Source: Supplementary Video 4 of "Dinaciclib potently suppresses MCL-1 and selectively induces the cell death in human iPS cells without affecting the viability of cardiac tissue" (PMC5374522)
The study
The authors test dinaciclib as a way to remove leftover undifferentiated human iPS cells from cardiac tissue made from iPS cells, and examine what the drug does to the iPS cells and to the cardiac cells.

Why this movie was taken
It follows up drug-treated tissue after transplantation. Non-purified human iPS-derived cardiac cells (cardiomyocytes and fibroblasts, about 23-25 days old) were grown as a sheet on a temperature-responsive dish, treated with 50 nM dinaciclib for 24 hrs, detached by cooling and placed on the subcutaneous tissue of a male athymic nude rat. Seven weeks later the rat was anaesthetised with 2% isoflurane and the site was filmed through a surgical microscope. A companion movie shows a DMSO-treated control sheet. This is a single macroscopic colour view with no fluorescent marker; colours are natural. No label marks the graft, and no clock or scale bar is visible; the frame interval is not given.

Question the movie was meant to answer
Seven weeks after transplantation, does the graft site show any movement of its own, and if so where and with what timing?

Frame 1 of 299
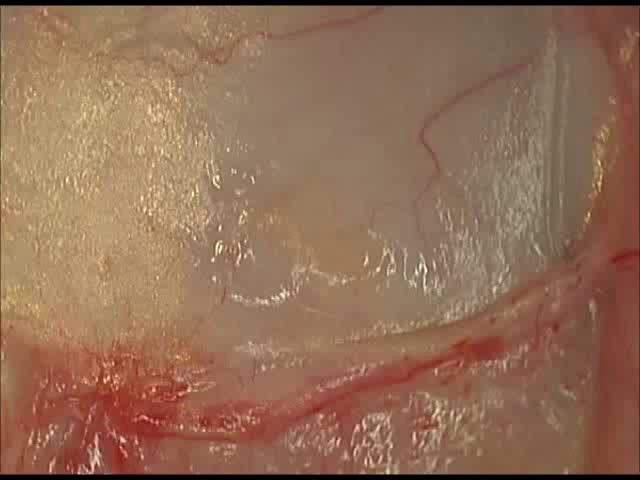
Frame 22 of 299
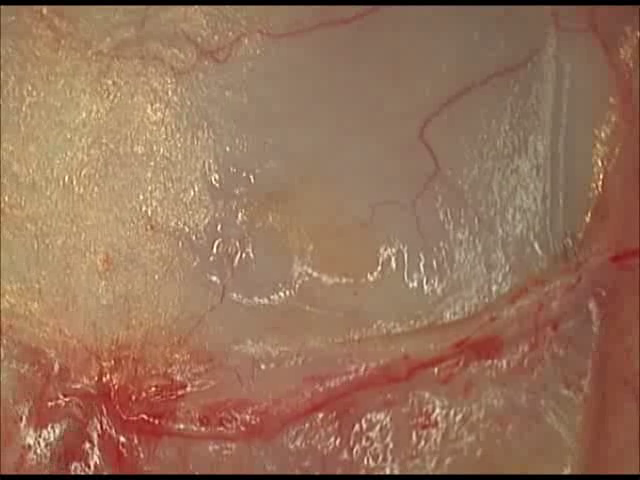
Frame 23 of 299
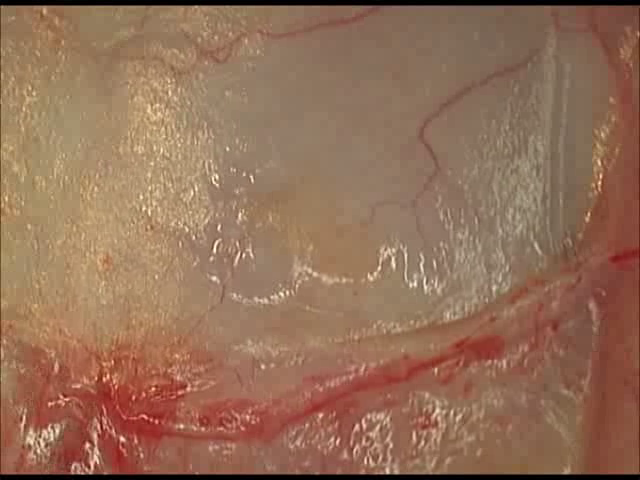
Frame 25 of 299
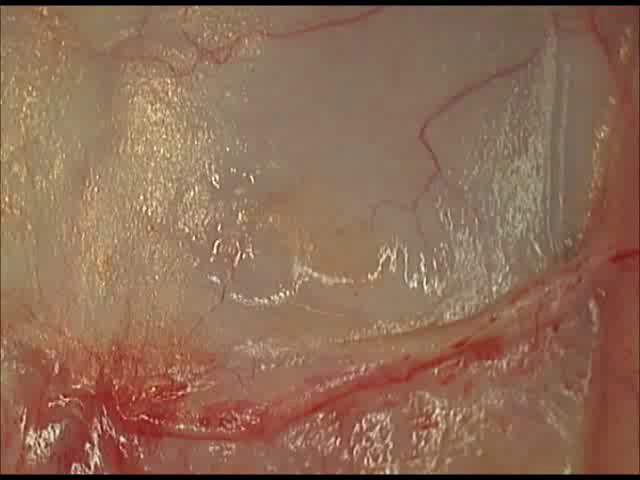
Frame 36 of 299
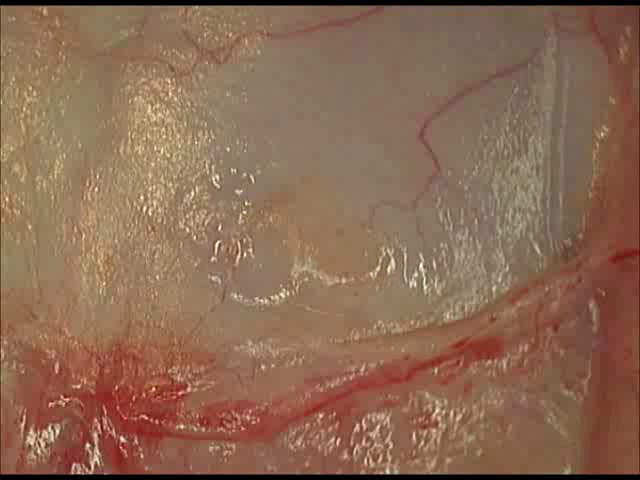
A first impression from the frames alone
The graft site twitches on its own every 27 frames or so, separately from the breath-like slide of the host bed. Seen: the border is open at frame 1. Further openings peak near 31, 58, 85, 112, 138, 166, 193, 220, 246 and 273, and another is nearly full at 299. The same glints return each time. The vessels and cut margin are still during several openings (31, 85, 166, 220, 246), and the bed slides over a closed border near 17, 105, 148 and 235. Established: human iPS-derived cardiomyocytes can fire spontaneously, and grafts of them can beat in nude rats. Inference: a dinaciclib-treated sheet still holds working, coupled heart muscle at seven weeks. This is the point of the movie, so it is important but not unexpected. No label proves the tissue is graft.

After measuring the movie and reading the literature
Drug-treated heart graft beats apart from breathing
Seven weeks after a drug-treated sheet of human heart cells was placed under a rat's skin, the patch in this movie twitches steadily about every 27 frames, apart from the animal's breathing, as the authors themselves reported.

What could not be tested comes first: there is no ECG, respiration record, human marker or histology for this graft in the paper parts I read, and I could not read a host pulse in the main movie. That the moving tissue is grafted muscle is therefore inferred. The movement itself is measured.

The movie holds two movements. Breathing slides the host bed and cut margin about every 43.8 frames. The right part of the wet border of the yellowish patch twitches on its own. After correcting for host shift, a template of the open border finds 10 of 10 openings named by the first reader, at 31 to 273, plus one near frame 3 and one near 298. The same isolated glint appears in all ten and is absent at breath peaks 17, 105, 148, 235 and 281. At the other two breaths, 61 and 192, a twitch happens to coincide. Intervals are 26-28 frames and show no preferred breath phase (n=10). With breathing modelled separately, a 27-frame period explains 74% of what remains, more than any of 200 surrogates.

The claim must be narrowed. The rhythm dominates only the right border and its neighbouring vessel branch, which is tugged and not still. It is weaker in the middle and left, and absent as a leading rhythm from the low border, left sheen, bed and margin, where slow residuals remain. Spread across the patch is not established. An earlier figure of mine, 1% of variance at the breath period after breath had been removed, is circular and withdrawn.

The best explanation is surviving human heart muscle beating by itself. Breathing fails on period and phase. The host heart would have to beat 1.6 times per breath in one small patch. A skeletal twitch is unlikely but not excluded. At a standard 30 frames per second the rate would be about 67 per minute, near the 54-58 per minute recorded electrically by the same group in other nude-rat grafts (PMC5371992); the true frame rate is unknown.

The one comparable movie, the DMSO graft, also twitches apart from breathing: 11 beats at uneven intervals of 13 to 47 frames (images). Locking to every second breath was tested and is not significant. With one rat per arm, neither the regularity nor the survival can be credited to the drug.

The source paper already states that beating was seen seven weeks after transplantation in both arms and titles the movie asynchronous beating. Figures 5 and 6 and supplementary figure 2 show only dish work. Only the frame-based timing is new. The finding is real, expected and already reported.

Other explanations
Breathing or passive tugging, about 1%: needs the same period or a fixed phase; period is 27.0 against 43.8 and phase R 0.03 (n=10); bed and margin hold 0-1% of raw variance at 27 frames. For it: the border does shift at each breath, and 2 of 7 breaths coincide with a twitch. | Host heartbeat or feeding artery, about 2%: would be only 1.6 beats per breath, too slow for a living anaesthetised rat (established knowledge), and confined to one patch. Its direct test failed: no identifiable host pulse in the main movie; the candidate 5.6-frame pulse is one small spot in the control, and I did not test sensitivity by adding a synthetic pulse. | Host skin or skeletal muscle twitch, about 3%: regularity and site argue against; not testable without histology or EMG. | Codec artefact, under 1%: 12-frame refresh spacing, same glint in ten events, 0 of 200 surrogates.

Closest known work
PMC5374522 (source, opened): same movie and same claim; timing not given. PMC5371992 (opened in passages), nearest outside paper: human iPS cardiac sheets around the vena cava of nude rats beat spontaneously, independent of host artery pulsation to at least 8 weeks, with separate electric potentials, 54 +/- 6 per minute at 4 weeks and 58 +/- 22 at 8 weeks. Differs: site, layers, no drug. PMC4757885 (opened in passages): same group, subcutaneous nude-rat site and microscope; sheets cultured at 42 C beat spontaneously at 1 week. Differs: treatment and time. PMC8971499: abstract opening only, not opened. Left as new: only the frame-based period and its measured independence of breathing in this one graft.

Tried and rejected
R2 at 43.9 after breath regression as evidence (withdrawn, circular). Fast-open/slow-close shape (withdrawn: 4-5 against 5-6 frames). Conduction from right to left (not established, 3 events). A whole-patch rhythm (narrowed to the right border and neighbouring vessel). Breath entrainment in the control (p about 0.07, not claimed; the breath template used frames 31, 91 and 209, so zero openness there is built in, while 121 at 0.11 is an independent check). Displacement-based breath removal in the control left a biased baseline with false steps and was replaced by a check. Host pulse in the main movie: not found, sensitivity untested. Codec refresh and breath harmonics: rejected.

